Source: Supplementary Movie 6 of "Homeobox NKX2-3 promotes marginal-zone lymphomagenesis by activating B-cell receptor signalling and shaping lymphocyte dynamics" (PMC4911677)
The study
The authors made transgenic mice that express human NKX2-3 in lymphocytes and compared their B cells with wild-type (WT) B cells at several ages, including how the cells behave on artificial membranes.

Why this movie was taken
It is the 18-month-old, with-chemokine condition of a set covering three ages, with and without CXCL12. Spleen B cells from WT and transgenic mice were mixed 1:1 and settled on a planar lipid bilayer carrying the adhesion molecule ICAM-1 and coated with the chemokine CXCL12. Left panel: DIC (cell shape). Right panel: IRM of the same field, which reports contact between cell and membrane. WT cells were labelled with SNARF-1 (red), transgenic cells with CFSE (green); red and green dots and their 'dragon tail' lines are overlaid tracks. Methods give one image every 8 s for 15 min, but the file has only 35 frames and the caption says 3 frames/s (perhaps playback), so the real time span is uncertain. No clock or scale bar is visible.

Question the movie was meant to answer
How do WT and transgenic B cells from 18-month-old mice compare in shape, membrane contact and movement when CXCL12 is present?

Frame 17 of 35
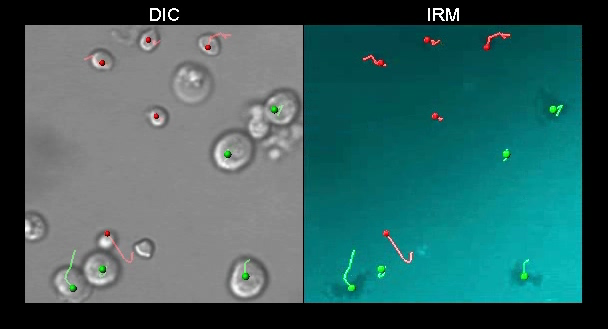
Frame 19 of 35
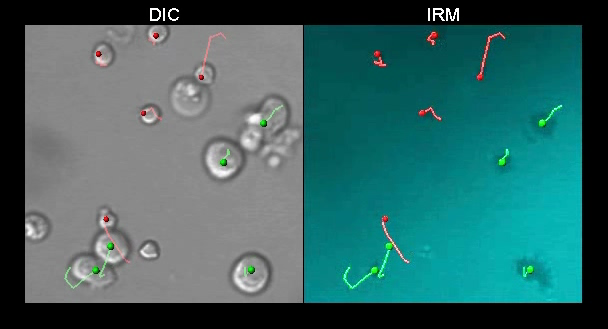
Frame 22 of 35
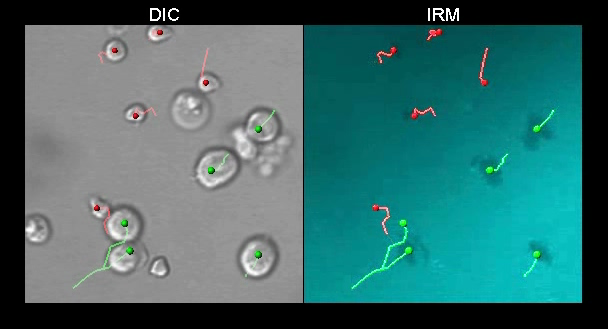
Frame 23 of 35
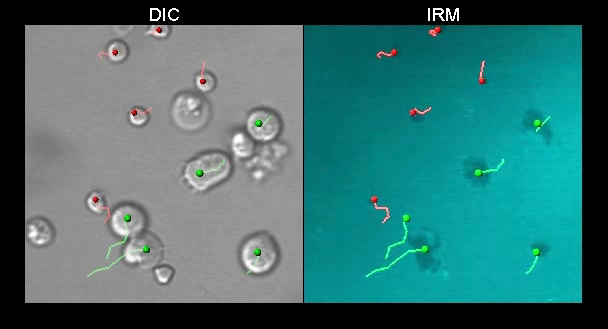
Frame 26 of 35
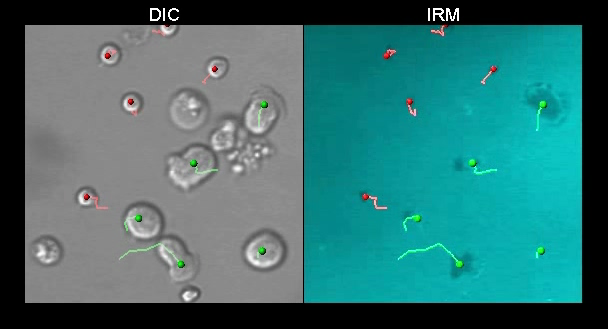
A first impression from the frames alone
A transgenic cell with no visible grip is carried nearly two diameters by its crawling neighbour, and stops when the neighbour leaves. Seen: the round partner shows no clear bilayer footprint in frames 16-26. Between about frames 16 and 24 it still moves by roughly one and a half to two of its own diameters, while the adherent, sheet-bearing leader spreads, slides beneath and around it, and passes from its left side to its right. Once the leader turns away (frames 25-30), the partner almost stops. The isolated transgenic cell does not make a matching journey, so field-wide flow is unlikely. Established: activated B cells can stick to each other, partly through LFA-1 and ICAM-1. Inference: one gripping cell can transport a non-gripping neighbour, so track length in this assay is not a measure of each cell's own motility. This bears directly on the WT versus transgenic comparison, because large transgenic cells touch each other often here.

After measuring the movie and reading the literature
One B cell may tow a loose neighbour
In two of six measured contacts across these films, a B cell with almost no visible grip on the membrane moved more than one cell width in step with a gripping neighbour, which suggests towing but does not prove it.

Two large transgenic B cells lie side by side in the 18-month, CXCL12 movie. The left one spreads and makes a dark footprint; its round partner makes almost none. Over frames 16-24 the partner shifts 67 px, nearly two diameters, with at most 91 px of dark area, some belonging to the leader. Their steps agree better than with any of 24 other time alignments. The sighting is real.

The account needs trimming. No bead control or adhesion block exists for such pairs. The isolated transgenic cell moves in parallel by 0.8 diameter and matches the partner's steps slightly better than the leader does (0.76 v 0.63), although two others go the opposite way. The leader almost loses its footprint in frame 19, when the partner is moving fast. The partner's own footprint appears in frames 26-27, just as the pair parts, so landing, rather than the leader's departure, may have stopped it.

I then counted. One rule applied to all six movies found six contacts between a gripping and a footprint-free transgenic cell. The passenger travelled over one diameter in three of six, and followed its neighbour in time in two: this one and one in the 18-month movie without chemokine. The second is cleaner in one way: six other transgenic cells match worse, and the passenger trails its leader, shows a narrow link near frame 18, lands its own footprint in frames 23-25 and stays. It is weaker in another: its time-shift rank is 3 of 25. Two pairs that looked convincing by eye failed the step test.

Nor does a missing footprint prove a passenger. Lone footprint-free transgenic cells travelled up to 1.86 diameters in eight frames at 12 months and 1.34 at 6 months with CXCL12, though none of four scorable cells in the 18-month movies passed 0.74.

Towing by a stuck neighbour remains the best reading of the two episodes, at about 0.6; weak crawling by both cells is the main rival. Geometry, footprints and shared steps are seen; force and molecules are not.

The source paper reports that these cells stick together and that blocking LFA-1 nearly abolishes the motile fraction, but shows no carrying in the text, figures and Supplementary Figure 6 examined. A later B-cell paper suggests that clusters are pulled by exchanging, transiently attached leaders. These are small examples of that idea. Whether carrying biased the published speeds is unknown; with CXCL12 the 18-month cells are not marked faster.

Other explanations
1. Both cells crawl, the passenger using contact too weak for IRM, or sliding. About 0.3 for the main episode. For: the lone footprint-free travel counted above (two round cells seen), and in the main movie another transgenic cell moves 43 px in frames 27-30 at zero footprint, though touching debris. Against: lone footprint-free cells in the two 18-month movies stay below 0.74 diameter in 8 frames (0 of 4 above).
2. Local flow or a shared disturbance. About 0.1 in the main movie. For: the isolated cell moves in parallel at 0.76. Against: distant-pair step correlation -0.02 to 0.07 in all six movies; other cells go the opposite way; the triangular debris beside the pair goes down-right while the partner goes up-right.
3. Shoving or rolling by the spreading leader rather than towing. About 0.1 as a separate cause in the main movie and not separable from towing there. Less likely in the second episode, where the passenger trails.
4. WT cell on top pulls the partner. Unlikely: it parts by about frame 23-24 while the partner still moves.
5. Tracking error. Not supported: body circle fits and dots agree.

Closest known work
PMC5895587 (opened, passages): B lymphocytes move singly or in clusters; its discussion suggests that clusters are 'pulled by exchanging leader cells that transiently engage in strong attachment to the matrix'. Same: gripping cell pulls others. Differs: there a suggestion from cluster tracking on collagen IV and fibronectin; left as new here is only a few two-cell examples on ICAM-1 bilayers in which IRM shows which cell has the footprint.
PMC4911677 (source, opened): reports stickiness, not transport.
Not opened, abstract openings only: PMC3995717 (CLL cell motility and homotypic contact); PMC6364505 (amoebae carrying cargo); PMC8880896 (floating, sliding and stepping lymphocytes). PMC1088047 (B-T conjugates, recalled) is not in the open collection, so untested.

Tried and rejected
First contact scan missed both known episodes because it averaged over long grip-free stretches; corrected so that it recovers them. Dropped after that scan: the 6-month pair as a repeat (passenger 2.06 diameters, but rank 10/23) and the upper-left 18-month pair (passenger 0.86 diameter, cosine -0.11, and a different cell matches at 0.78), both convincing only by eye. Pooled step sizes: main movie 0.26 v 0.08 diameter beside gripping v non-gripping neighbours (n=10 v 24), but 0.09 v 0.07 in the 18-month no-CXCL12 movie, so no general rule. Template drift tracking failed for two of three objects. Global-background footprint measure missed off-centre patches, replaced by local normalisation. Dot detection failed in the two 6-month movies, redone.

